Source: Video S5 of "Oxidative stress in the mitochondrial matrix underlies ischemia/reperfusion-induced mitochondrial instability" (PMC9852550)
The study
The authors culture confluent monolayers of neonatal rat ventricular myocytes, make the centre ischemic by laying a glass coverslip on it, lift it to reperfuse, and examine mitochondrial membrane potential, glutathione redox state, calcium and electrical activity.

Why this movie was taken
It is one of three voltage recordings (before, during and after ischemia) from monolayers preincubated with, and kept in, GSH monoethyl ester, a membrane-permeable glutathione derivative. This one is during ischemia, with a 15 mm coverslip on the centre of a 22 mm monolayer. Bipolar point electrodes at the edge pace it at 1 Hz, 3 volts. Sarcolemmal voltage is mapped with the dye di-4-ANEPPS and a 464-photodiode array; a change from blue to red means depolarization. Single panel, a hexagonal field. Processing can amplify noise, so not every colour change is an action potential. Frame interval and scale bar are not given.

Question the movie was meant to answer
How do paced voltage waves travel through the treated monolayer while its centre is under the coverslip?

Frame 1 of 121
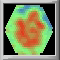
The system is a confluent sheet of neonatal rat ventricular myocytes, joined electrically by gap junctions. In healthy cells, a paced stimulus opens sodium channels, the membrane depolarizes, and current passing into neighbours carries the action potential across the sheet; potassium currents then restore rest. Under the coverslip, cells lose exchange with the bath, so oxygen and substrate run down while acid, potassium and metabolites build up. In other ischemic cardiac preparations this partly depolarizes cells, inactivates sodium channels and opens ATP-sensitive potassium channels, slowing or blocking conduction. The experiment asks how waves paced at the edge meet this centre when the cells have been supplied with glutathione ester.

In this frame the monolayer is already split electrically: a large, irregular central territory gives a depolarized di-4-ANEPPS signal, most of the surrounding rim is intermediate, and two stretches of the outer rim are most polarized. The central territory probably lies within the ischemic zone, though the coverslip edge is not marked. The central cells may be firing, repolarizing late or resting partly depolarized; alternatively, weak signals there may be scaled-up noise, which would suit their patchiness. One frame cannot separate these, nor show whether a wave is moving.

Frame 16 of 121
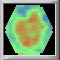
The surviving rim fires one action potential, which travels around the central territory rather than visibly through it. The cells along the lower edge, first right of the midline, and then both flanks depolarize while the upper rim is still at rest; the upper rim then fires as the lower cells repolarize. That order suggests that the paced wave starts near the lower edge and splits into two arms, which converge in the upper rim right of the midline. The two most polarized stretches are therefore excitable tissue reached late. The rim has recovered most of the way by this frame, though its signal is still falling.

One pocket of cells inside the upper left rim behaves differently. It stays behind while the outer rim beside it fires, then depolarizes strongly for about one frame, two frames after that neighbour, which suggests border cells charged slowly through weak coupling. The rest of the centre shows no distinct upstroke and recovery, only patchy fluctuation and a slight downward drift, so my earlier suggestion that it was firing or repolarizing late now looks unlikely. Its cells are probably inexcitable, through depolarization-inactivated sodium channels, open ATP-sensitive potassium channels, or both. Its steady level may be scaled noise rather than true depolarization. For this beat, glutathione ester has not preserved visible conduction through the centre.

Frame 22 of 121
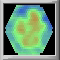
The sheet is between beats: no new wavefront leaves the lower edge, and the rim keeps sliding toward more polarized values, deepest along the upper rim and the upper right flank. The rim and the central territory fall by nearly the same amount, so most of this slide is probably a baseline drift shared by the whole recording. Potassium currents finishing repolarization explain the rim's earlier, faster fall better than this slow, common one.

The central territory falls gradually and almost everywhere, with no preceding upstroke and no front moving inward. Late repolarization of a hidden action potential is therefore unlikely. Electrotonic pull from the rim is also a poor explanation, because in cardiac tissue passive current usually fades within about a millimetre. The fall is therefore weak evidence that central cells are regaining polarization. Their patches rearrange from frame to frame, as noise would. The boundary with the rim holds its position, suggesting a stable territory of impaired excitability.

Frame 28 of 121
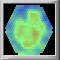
The rim remains in diastole between paced beats. Its upper part and both flanks settle slightly further toward polarized values, with no wavefront crossing them. The decline is now small, so these cells are probably near rest, held there by inward-rectifier potassium current while their sodium channels recover for the next stimulus. The lower edge stays less polarized than the upper rim. Its left end brightens a little in this frame, but similar brightening has come and gone there, so it cannot yet be called the next paced upstroke.

In the centre, the strongest spots appear in different places without a consistent path, and none spreads to its neighbours or into the rim. This fits amplified noise over tissue with little signal better than local firing or a small re-entrant circuit. The territory's outline persists, but a quiet interval cannot test whether it still blocks conduction; the next beat can.

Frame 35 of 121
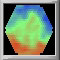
The next paced beat has captured the rim. Cells at the lower edge, centre to right, depolarize abruptly from rest, and within about one frame the action potential spreads along the whole edge and up both lower flanks. Sodium-channel upstrokes relayed through gap junctions would produce this fast, ordered advance. The upper rim and upper right flank are still polarized, waiting for the wave. The left arm is ahead, nearing the left corner although it had farther to go, so conduction is probably slower on the right, perhaps from poorer coupling or excitability.

At the central territory, the front stops: the strongly depolarized rim ends along its lower border, and the cells beyond keep their intermediate, patchy signal. This repeats the earlier beat and supports stable conduction block rather than chance noise, though one advancing frame cannot exclude slow, low-amplitude entry. The brightening at the left end in the last note was not the upstroke.

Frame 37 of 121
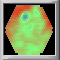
The paced wave has nearly completed its detour: its two arms have climbed the flanks and are about to meet in the upper rim. The left arm has fired the upper left rim past the midline, the right arm has reached the upper right corner, and the cells between them have risen from rest to an intermediate level. When the arms meet they should extinguish, since each runs into the other's refractory tissue. The lower edge is already partway repolarized, probably as potassium currents overtake calcium current. The right arm roughly kept pace here, so any slower conduction is probably confined to the lower right; the wave began right of the midline, so a shorter path does not explain the left arm's lead.

A small pocket of cells bordering the central territory, inside the upper left rim, stays polarized while the outer rim beside it fires. The same cells lagged on the first beat and then fired about two frames after their neighbours, so weak coupling that delays them is more likely than complete failure. The rest of the centre still shows no travelling upstroke, supporting conduction block despite glutathione ester.

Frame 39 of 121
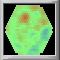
The two arms of the paced wave have met and the action potential has ended there. One frame after the last note, the upper rim is depolarized continuously from flank to flank; now it has largely repolarized, with only its right part and the upper right flank still slightly depolarized. The meeting point therefore lay right of the midline, and no wave passes beyond it, as expected when each arm runs into refractory cells. Recovery broadly follows activation: the lower right rim, among the first to recover, is now most polarized.

The pocket inside the upper left rim has risen from polarized to strongly depolarized while the rim beside it recovers. It fires two frames after its neighbour, the same delay as on the first beat, and reaches about three quarters of the rim's amplitude, far beyond the flicker seen at this site between beats. Noise is therefore unlikely; these are probably excitable border cells charged slowly through weak coupling at the edge of the ischemic zone. Such a delay could in principle allow re-excitation, but its neighbours are not being recruited. The rest of the centre shows no wave.

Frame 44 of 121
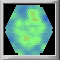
The rim is completing repolarization after its paced beat, probably as outward potassium currents take over from calcium current, and no second wave follows. Polarized signal appears first along the lower right flank and upper left rim, then joins into a nearly complete ring around the central territory. Recovery does not simply retrace activation: the lower right flank fires after the left lower flank but recovers about a frame sooner, so its action potential is shorter. The upper right flank looks deeply polarized early mainly because its resting level is deeper; measured from its own rest, it recovers at about the same time as the left flank.

The pocket at the upper left border loses its strong depolarization within about a frame, much faster than the rim, and its cells then polarize again. An upstroke and recovery at the same delay on two successive beats favour late firing of excitable border cells over noise. So brief an action potential would fit open ATP-sensitive potassium channels, but the map cannot show this. Its neighbours keep recovering, so the delay caused no re-entry.

The central territory stays near its intermediate level, with shifting patches. Its outline re-emerges mainly because the rim moves away from it, consistent with block or little usable signal there.

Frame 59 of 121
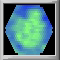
The rim has entered diastole again: its cells finish repolarizing, quickly at first and then more slowly, and no new paced front appears. The upper rim and upper right flank reach the most polarized values, while the lower edge stays shallower, the same pattern as in the previous diastole. That repetition suggests lasting regional differences in resting potential or signal amplitude, which this recording cannot separate.

The late-firing pocket at the upper left border now rests well below the central territory, though not quite as deep as the adjoining rim, and holds there. A stable resting phase after each delayed depolarization strengthens the case for excitable border cells. The blocked territory therefore probably has an irregular edge, notched by this pocket.

Central cells show no wave or inward front; their strongest patches keep moving, then fade as the territory drifts slightly lower. With no upstroke before it, this fall is more likely shared baseline or processing drift than recovery. The next beat must test whether block persists.

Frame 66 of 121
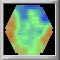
The rim has captured another stimulus, and the paced wave again detours around the central territory. Cells along the whole lower edge fire together, then relay the action potential up both flanks, so the left arm now nears the upper rim while the right has only just passed the right corner. The left arm's lead recurs although earlier waves began right of the midline, so it probably reflects slower conduction on the lower right. Beats start 30 frames apart; if every 1 Hz stimulus captures, each frame represents roughly 33 ms.

Lower-edge cells just right of the midline are already repolarizing, while the flanks remain strongly depolarized. Being activated early is enough to explain this.

The central territory again shows no inward front, its lower half even dipping slightly as the rim fires. Slight depolarization along its lower right border could be electrotonic spread or spatial smoothing. This repeated failure strengthens the case for stable block despite glutathione ester. The upper left pocket remains mostly polarized, so whether it fires late for a third time is still to be tested.

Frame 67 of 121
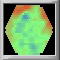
The two arms of the paced wave are converging in the upper rim, repeating the previous beat's detour. In one frame the left arm has fired the upper left rim to about the midline, while the right arm has climbed the upper right flank; the cells between them have risen from rest only to an intermediate level, so collision is imminent. If a frame is about 33 ms and the field spans most of the dish, the rim conducts at roughly 20 cm/s, ordinary for healthy neonatal myocyte sheets (about 19 cm/s in PMC5431527).

The pocket inside the upper left rim again stays polarized while the rim beside it fires. On the last two beats its upstroke came two frames after its neighbour's, so it is not yet due. Lower-edge cells right of the midline lead repolarization, as they did a frame ago.

Most of the central territory lifts slightly and almost at once, without a front. A similar small lift, about a tenth of the rim's response, accompanied both earlier beats. Because it comes with each beat yet does not arrive later toward the middle, spread of the rim's signal by optics or processing is likelier than drift or conduction, so block still appears to hold.

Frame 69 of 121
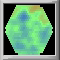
The paced wave has ended in the upper rim: its two arms joined right of the midline one frame after the last note, where each met the other's refractory tissue, and most of the rim has since repolarized. Only the upper right rim and adjoining flank stay slightly depolarized, being last to fire, while the inner lower right flank is already among the most polarized, as on the previous beat. The same collision site and recovery order suggest that the rim's route is fixed.

The upper left pocket fails to repeat its behaviour. At this phase of both earlier beats it was strongly depolarized; now it is deeply polarized and shows no upstroke at all, although the rim beside it has fired as before. Its cells were probably being reached across a barely adequate connection, and this time the current has not brought them to threshold. If so, the blocked territory has gained a little ground, or this pocket follows only some beats.

The centre falls patchily without an upstroke, so block apparently persists and its slight lift has reversed.

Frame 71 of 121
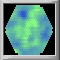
The rim is completing repolarization with no second wavefront, as outward potassium currents probably overtake calcium current. Most of the fall comes in the first frame after the last note and less in the next, leaving polarized stretches on both flanks and along the lower edge, while the far upper right rim lags, as expected where the wave ended. The lower right flank again recovers ahead of the left flank although it fired later than the left's lower part, which repeats the earlier beat and supports a shorter action potential there. The deep signal on the upper right flank owes more to its deeper resting level.

The upper left pocket still shows no delayed depolarization: its cells stay polarized throughout and end as the deepest in the field. They have failed to respond to this beat after responding late to the two before it, perhaps because border coupling or excitability has become marginal. Another beat is needed to tell lasting failure from an intermittent response.

The central territory keeps shifting patches near its intermediate level, with no wave and no escape into the recovering rim. Block persists.

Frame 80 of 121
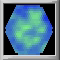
The rim settles into a third diastole: its cells complete repolarization and drift toward rest, probably held there by inward-rectifier potassium current. The upper right rim, last to recover, has caught up, and the upper rim and upper right flank again become the most polarized while the lower edge stays shallower. This pattern has now followed every recorded beat, so it reflects lasting regional differences rather than one beat's timing.

The upper left pocket never depolarizes after this beat and comes to rest near the rim's level, so its cells missed the beat entirely. Beside it, a lobe of the central territory reaches toward the upper right rim and stays less polarized throughout, too long for late repolarization, which suggests that the blocked region's border is irregular.

Central patches keep rearranging, including a polarized spot that appears mid-territory only at the end, as noise would. No front enters or leaves, but this quiet interval does not test block again.

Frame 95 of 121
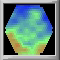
The rim has captured a fourth stimulus: after a quiet diastole, cells along the lower edge depolarize within two frames, and the action potential climbs both flanks. The left arm has reached the left corner while the right is only on the lower right flank, so the left's lead recurs. Firing again comes about 30 frames after the last beat, consistent with every stimulus capturing and an unchanging route.

Lower-edge cells just right of the midline are less depolarized than those on either side. They probably fired first and are already repolarizing, as on the previous beat, which would place the wave's start near them; a weaker local response could look similar.

The front again stops at the lower border of the central territory, where a strip stays at its intermediate level or below. The slight lift deeper in its lower half has no front linking it to the rim and resembles earlier flicker, so block persists despite glutathione ester. The upper left pocket still rests with the upper rim, awaiting the wave.

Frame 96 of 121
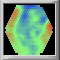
The paced wave is now climbing both flanks of the rim, with the lower edge recovering behind it. In one frame the left arm has run from the left corner to the upper left corner, while the right arm has only just passed the right corner. The left arm covered more ground in this interval as well as starting ahead, so conduction on the right is probably somewhat slower, though timing this coarse gives only a rough comparison.

Lower-edge cells just right of the midline have fallen to an intermediate level before the cells beside them, which supports their being early activators rather than weak responders.

The intermediate signal now reaches from the central territory to the lower edge, but rim repolarization creates that continuity; it is not a wave entering or leaving. Central patches rearrange without a front, so block persists. The upper left pocket stays polarized inside the firing rim, so whether it fires late remains open.

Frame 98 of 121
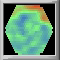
The two arms of the paced wave have met in the upper rim, completing the fourth detour around the central territory. One frame after the last note, the upper rim was depolarized from flank to flank; now its strongest signal lies at the upper right corner while the upper left recovers, so collision again falls right of the midline. The right arm crossed the whole upper right flank in that single frame, so my suggestion of slower conduction on the right should be limited to the lower right.

Recovery follows behind: the lower edge and lower right flank are already polarized, and the left flank has fallen to intermediate.

The upper left pocket stays polarized, only slightly shallower, although the rim beside it fired at least two frames ago. At this stage of the first two beats its cells had begun to rise steeply or had fired. A second miss argues against an alternating response and suggests that the connection into this pocket has failed for the present, though a slightly later upstroke remains possible. No front crosses the centre, so block persists despite glutathione ester.

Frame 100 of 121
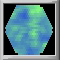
The rim is repolarizing behind the fourth wave, and no second front follows, so the arms' collision again leaves no excitation to re-enter. The upper right rim, where the wave ended, falls from strongly depolarized to intermediate over two frames and lags the rest. The adjoining flank fired about half a frame earlier and rests at a deeper level, which explains much of why it already looks polarized; a longer tail of repolarization in the upper right rim probably adds to the difference. The lower edge and lower right flank are among the most polarized parts of the rim.

The upper left pocket grows more polarized instead of firing late. Its cells responded to the first two beats and have missed the last two, so they do not alternate. Progressive loss of excitability or coupling at the ischemic border is a likely reason, though four beats cannot exclude chance dropout.

An intermediate strip now joins the upper right rim to the centre, but it emerges mainly because cells on both sides polarize. No front travels along it. The centre's general fall again lacks an upstroke, so block persists.

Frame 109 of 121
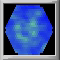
The rim enters its fourth diastole as outward potassium currents complete repolarization, quickly over the first five or so frames and then more slowly. The upper right rim, where the wave ended, loses most of its residual depolarization within about three frames. The upper rim and upper right flank again become the most polarized. The intermediate strip between that rim and the centre fades in mid-interval and then partly returns as a faint spot, with no front along it, so it is more likely a band of weak, noisy signal than a conducting path or late repolarization. The upper left pocket comes to rest near the rim without firing late.

Central cells also drift lower without an upstroke, which again suits shared baseline drift better than recovery. Their patches are not wholly random, as I implied: a few sites, most often one in the lower left of the territory, keep returning. None spreads, so they are probably sites of weak, noisy signal rather than foci. With beats about 30 frames apart, no further paced wave is likely before the recording ends. The evidence for block therefore rests on four similar detours.

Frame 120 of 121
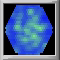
The rim stays in diastole to the end of the recording: its cells hold near rest and no new wavefront leaves the lower edge, as expected with the next beat not due until about frame 124. The strip toward the upper right rim comes and goes through mid-diastole without any wave, as a band of weak, noisy signal would.

In this last frame alone the central territory jumps toward depolarized values at several separate patches at once, more than twice its largest earlier one-frame change, while the rim shifts only slightly in the same direction. No front links the patches to one another or to the rim, and no stimulus preceded them. Spontaneous firing in ischemic cells is possible, but simultaneous appearance at unconnected sites makes noise or a processing effect at the recording's end likelier.

Four detours around the centre therefore remain the main evidence: rim cells relay every beat while central cells show no visible propagation despite glutathione ester. This recording alone cannot say whether treatment altered the block, or aids recovery on reperfusion.

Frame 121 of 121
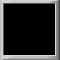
The monolayer's voltage can no longer be read: the whole map, rim and centre together, goes blank in a single frame. No wave or loss of excitability could remove the signal from every cell at once, so this is the end of the recorded data, not a change in the myocytes. The last readable state is a rim resting in diastole around a patchy centre, before a fifth paced beat would be due.

Because the recording stops here, the late central depolarization, present in only one readable frame, cannot be followed. Its timing fits an end-of-recording processing effect better than spontaneous firing, though it proves neither. What stands is that four paced waves travelled around the centre and none visibly crossed it, probably because ischemic cells there were inexcitable despite glutathione ester. The only cells of the territory's edge seen to fire, the pocket inside the upper left rim, followed the first two beats late and missed the last two.

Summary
This sheet of neonatal rat ventricular myocytes relays paced action potentials from cell to cell through gap junctions. With its centre under the coverslip, it behaves as a conducting rim around a territory with no visible propagation. Four paced waves cross the rim, at about frames 4–9, 34–39, 64–69 and 94–99. If every 1 Hz stimulus captures, a frame lasts about 33 ms.

Each wave starts at the lower edge, splits into two arms that climb the flanks, and ends where they meet in the upper rim, right of the midline. No re-entry follows. The rim then repolarizes and rests until the next stimulus.

A pocket of cells at the territory's upper left border fires two frames after the rim beside it on the first two beats, then not at all on the last two. Other central cells show only shifting patches, slow drift and a small lift with each beat that does not travel. They are probably inexcitable, through sodium-channel inactivation, open ATP-sensitive potassium channels, or both, but the voltage map cannot identify the cause. The signal ends at frame 121.

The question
The movie answers the question clearly for the route and only partly for the state of the central cells. Paced waves travel around the covered centre, and none visibly crosses it. Frame 35 shows the front stopping at the territory's lower border. Frames 37, 67 and 96 show depolarized flanks on either side of a centre without a front, and frames 38, 68 and 97 show the arms joined beyond it. In the companion recording before ischemia, waves from the same lower edge cross the whole sheet, centre included, at nearly uniform amplitude; here the centre's response is about a tenth of the rim's. Glutathione ester therefore did not preserve visible conduction during ischemia. The slow downward drift of the map also occurs before ischemia, so it does not report central recovery. Low-amplitude or very slow conduction could hide in the noise, and the coverslip edge is unmarked. In the companion reperfusion recording the upper left rim fires about every five frames, far faster than pacing, so the treated sheet was not free of arrhythmia afterwards. Without untreated recordings, none of this shows whether treatment altered the block.

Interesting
The upper left pocket responds late, late, then not at all twice (strong at frames 9 and 39, absent at 69 and 99). Each response reaches about three quarters of the rim's amplitude and far exceeds the site's noise, so local firing is fairly certain. The loss probably reflects coupling or excitability failing at the ischemic border as block extends, but with four beats chance dropout remains possible. Microelectrode recordings there over many beats, with the coverslip edge marked, would decide.

The left arm leads repeatedly, so the collision falls off-centre, although the wave starts right of the midline. Conduction is probably slower at the lower right; before ischemia the two lower flanks fire together, which suggests that ischemia slowed it there, if this is the same sheet. The recurrence is fairly certain, the cause is not. Pacing from several sites, then staining connexin-43 and mapping cell alignment, would test it.

Repolarization does not simply follow activation. The lower right flank and right corner have the briefest action potentials, about 2.5 frames at half amplitude against about 3.5 on the left flank, and the upper right rim has a long tail. Differing potassium or calcium currents, or proximity to ischemia, could explain this. The differences are near one frame, so confidence is moderate. Faster mapping would settle it.

